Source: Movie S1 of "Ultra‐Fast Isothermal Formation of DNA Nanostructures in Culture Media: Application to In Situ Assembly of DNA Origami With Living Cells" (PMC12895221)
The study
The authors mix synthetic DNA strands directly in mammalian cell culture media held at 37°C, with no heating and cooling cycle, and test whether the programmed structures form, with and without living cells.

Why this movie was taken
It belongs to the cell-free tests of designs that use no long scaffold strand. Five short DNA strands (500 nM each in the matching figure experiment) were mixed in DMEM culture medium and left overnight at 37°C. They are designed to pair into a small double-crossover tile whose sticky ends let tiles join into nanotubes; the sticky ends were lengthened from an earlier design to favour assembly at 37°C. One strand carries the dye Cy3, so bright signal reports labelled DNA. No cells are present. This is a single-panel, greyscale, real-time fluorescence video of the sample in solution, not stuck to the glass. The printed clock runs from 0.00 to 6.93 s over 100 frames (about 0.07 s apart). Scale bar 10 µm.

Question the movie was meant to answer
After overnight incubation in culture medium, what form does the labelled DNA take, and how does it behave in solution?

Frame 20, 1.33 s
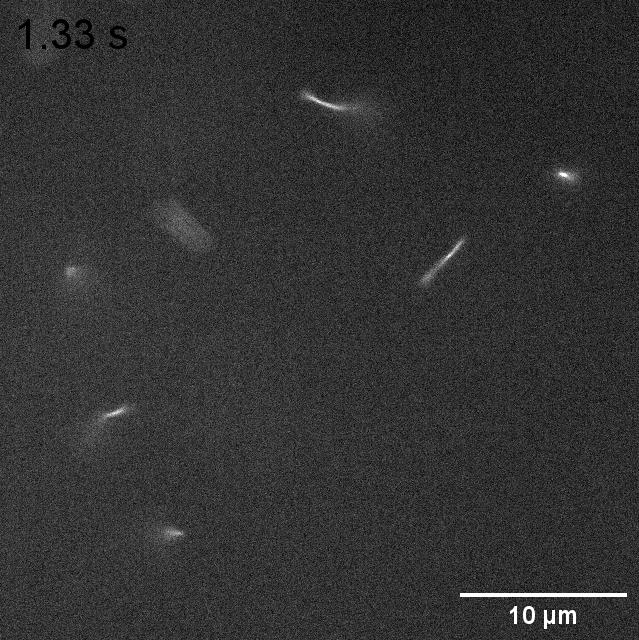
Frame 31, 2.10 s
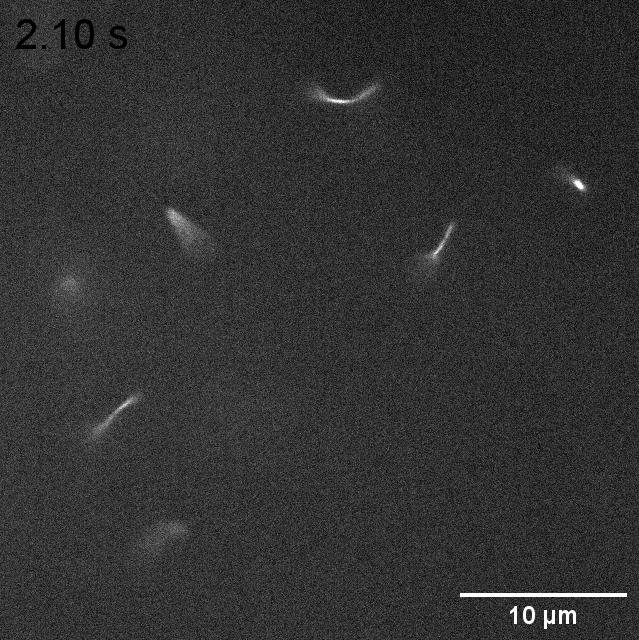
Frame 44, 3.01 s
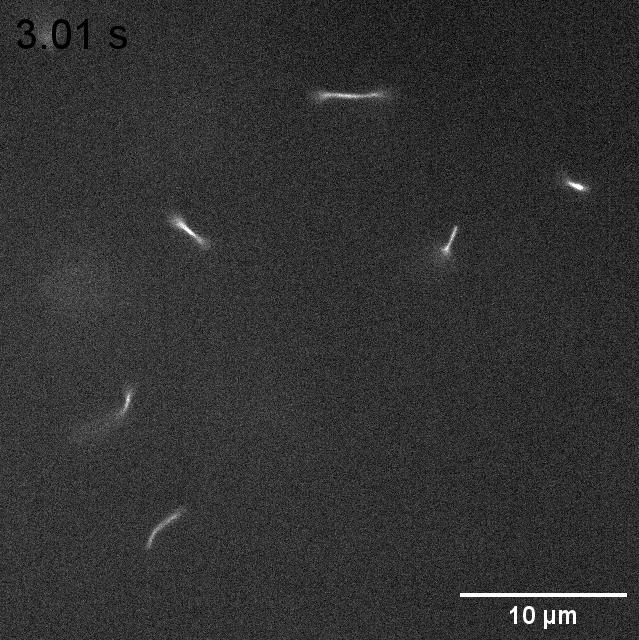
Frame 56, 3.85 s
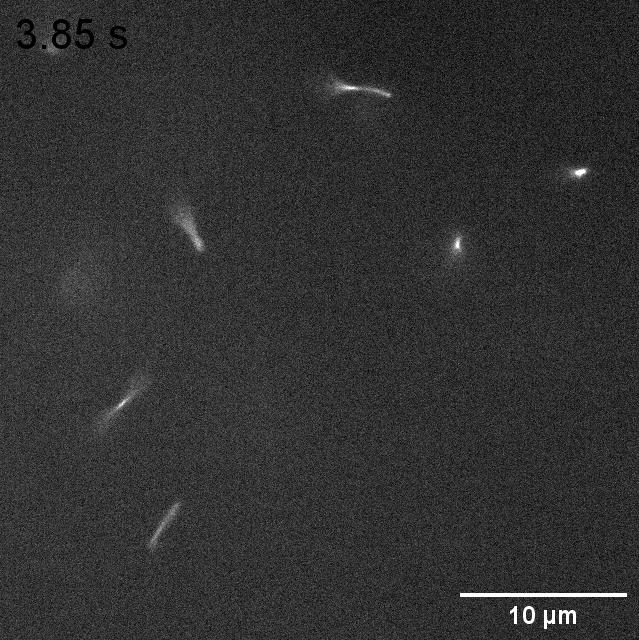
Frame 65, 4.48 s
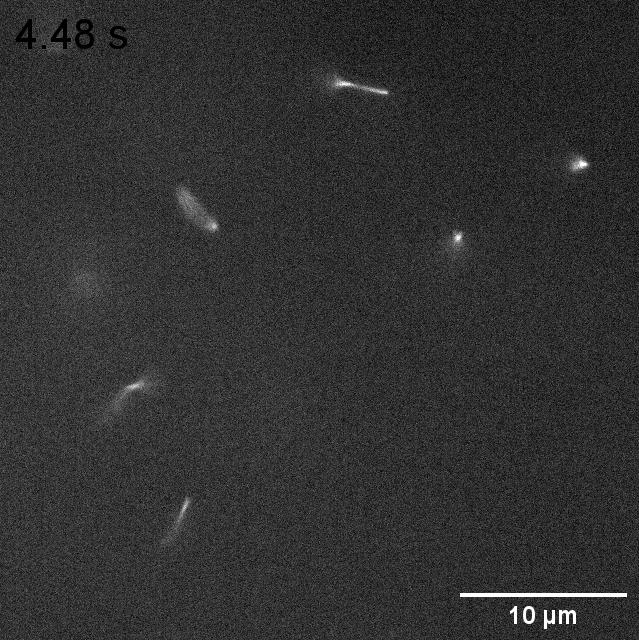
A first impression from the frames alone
The tightest hook belongs to a faint, short tube: it may be a narrower and softer tube type. Frames: near 2.94 s the lowest tube curls one end through roughly 90° over about 2 µm, partly opens one frame later, looks nearly straight by 3.15 s, bends again by 3.36 s, and hooks near an end at 5.53 s. It generally looks dimmer along its length than the top and upper-left tubes when those are sharp. Established: bending cost scales as persistence length times angle squared over twice the length, so this hook would cost around 12 kT at a 20 µm persistence length and about 4 kT at 6 µm, if the projected angle is the true angle. Double-crossover tile tubes can form with different circumferences, and thinner tubes are much softer. Inference: fewer tiles around the wall, a local weak point, or an incompletely closed ribbon could explain both faintness and flexibility. Projection of a tilted arc can exaggerate the angle, and slight defocus can mimic dimness.

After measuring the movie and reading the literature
A DNA tube's sharp bend is ordinary jiggling
One floating DNA tube really does curl by more than a right angle and then straighten within about a seventh of a second, which heat alone would often do to a tube of published softness; it looks softer than two of its neighbours, but being dim does not explain that.

This movie cannot show the width or wall structure of the tube, so the proposed tube type is untested. What can be tested gives a mixed answer.

The hook is real, in one of six traceable tubes. The angle between the tube's ends grows from 25° to 86°, 106° and 114° in frames 40-43, then falls to 42° and 5°. The traced length stays at 3.5-3.6 µm while the chord goes from 2.8 to 3.5 µm. That rules out a tilted arc and a frozen kink. Bends of at least 80° occur in two of six tubes, this one and the bright top tube. The claimed second hook at frame 80 is out of focus and foreshortened; frames 49, 58 and 61 are better repeats.

The hook needs no special tube. Published double-crossover tubes have persistence lengths of 4-5 µm (PMC8196065) or 8.1 µm (PMC10134436). This tube's fluctuations give about 4 µm. Simulated with its own 29 frames, a bend this large appears with probability 0.38-0.47 at 4 µm, 0.11-0.15 at 6 and 0.04 at 8. It looked surprising only beside an assumed 20 µm.

Softer than its neighbours: partly. One stiffness for all six tubes is rejected (p 0.001-0.012), which goes against my first view that they are alike. The tube is softer than two of four neighbours tested (right-middle, upper-left) and not distinguishable from the other two (top, lower-left). Second-mode estimates show a smaller spread and do not make it the softest, samples are small, and the model assumes one shared correlation time.

Fainter and therefore softer: not supported. In focus it is dimmer than three of five neighbours and equal to two, 437 against 427 and 432. Whole-tube flux does rank it last. One equally dim neighbour is eight-fold stiffer, and the bright top tube appears as soft, though less so in its sharpest frames. Brightness and stiffness are not significantly related in six tubes (rho 0.54, p 0.27); dropping the top tube gives 0.90, after the fact.

The source paper reports free fluctuation and diameter dispersion, and Figure 2D shows bent filaments and unequal widths by eye. The supplementary legends include no nanotube figure. Imaging followed dilution into magnesium buffer.

Verdict: a real hook, explained by ordinary thermal bending of a tube at the soft end of an apparent spread. The cause of the spread is unknown. Many tubes filmed between close glass plates, with widths from electron microscopy, would settle it.

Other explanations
1) G is a narrower and therefore both fainter and softer tube type (about 20%). For: lowest whole-tube flux per length; softer than 2 of 4 neighbours tested; published width dispersion. Against: F and C have equal in-focus brightness, yet C is 8-fold stiffer; bright A is as soft as G. Brightness against stiffness over all 6: rho 0.54, p 0.27; rho 0.90, p 0.04 only if A is dropped after the fact (n=5). A's softness is itself less secure: in its few sharpest frames it reads 8.5 or 19.6 µm, which would weaken A as a counterexample. 
2) Local weak point or hinge (about 5%). For: curvature in fr 43 is off-centre. Against: smooth arcs at fr 41-42 and 58, opposite bend at fr 61. 
3) Unclosed ribbon (about 2%): no evidence either way. 
4) Projection or defocus (under 3% for fr 41-43): excluded by constant contour and narrow width; does affect fr 80. 
5) Drag or flow bending (under 5%): mean drift is only 0.18, -0.37 µm/s; shear was not tested. 
These overlap with the thermal explanation, since a narrower tube would also bend thermally.

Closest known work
Nearest: PMC8196065 (opened, passages), DX-tile nanotubes; states measured persistence length 4-5 µm for free tubes. Same kind of tile, different sequences and setting; matches G. Left over: the apparent tube-to-tube stiffness spread in one preparation. 
PMC10134436 (opened, passages): Cy3-imaged DX tubes, 8.1 µm; one ensemble value from adsorbed tubes. 
PMC12120994 (opened, passages): five-strand isothermal tubes, 22 ± 4 nm wide, generally 6-7 tiles round, versus 12 ± 2 nm when annealed in magnesium; width variation, no stiffness in the passages returned. 
PMC8233940 (opened, passages): theory using 27 µm for another DNA nanotube. 
PMC9134502 (opened, passages): crowder-bundled filaments up to 26.8 µm, a precedent for stiff bundles.

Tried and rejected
Tilted arc: rejected by contour conservation. Rigid kink turning in space: rejected because chord equals contour at fr 45 and the bend changes sign. One shared stiffness for six tubes: rejected, against my first reading. Brightness as a predictor of softness: not significant in 6 tubes. 
My earlier 'ten independent looks' estimate (0.25, 0.07, 0.02 at 4, 6, 8 µm) is replaced by the correlated simulation; it gave the hook lower odds at each stiffness. 
Relaxation time as an independent stiffness gauge: abandoned. G's correlation is 0.89, 0.58, 0.22 over 1-3 frames and all six tubes diffuse at about 0.06-0.14 µm²/s, several-fold below my free-rod estimate (~0.8, inference). The clock, wall drag, viscosity or centroid bias could cause this; unresolved. 
Against the first-mode values: second-mode estimates are 20, 7.5, 8.7, 18, 9.4 and 10.7 µm for A, B, C, D, F, G, a much smaller spread that does not put G lowest. This mode is noisier, but it weakens the stiffness-spread claim. 
Effective sample sizes are small: 3-12 for the neighbours, 10-19 for G. Saturated pixels are most frequent in B (9.9 per frame; others 0.7-3.3), so B's flux may be low and it may never lie flat.

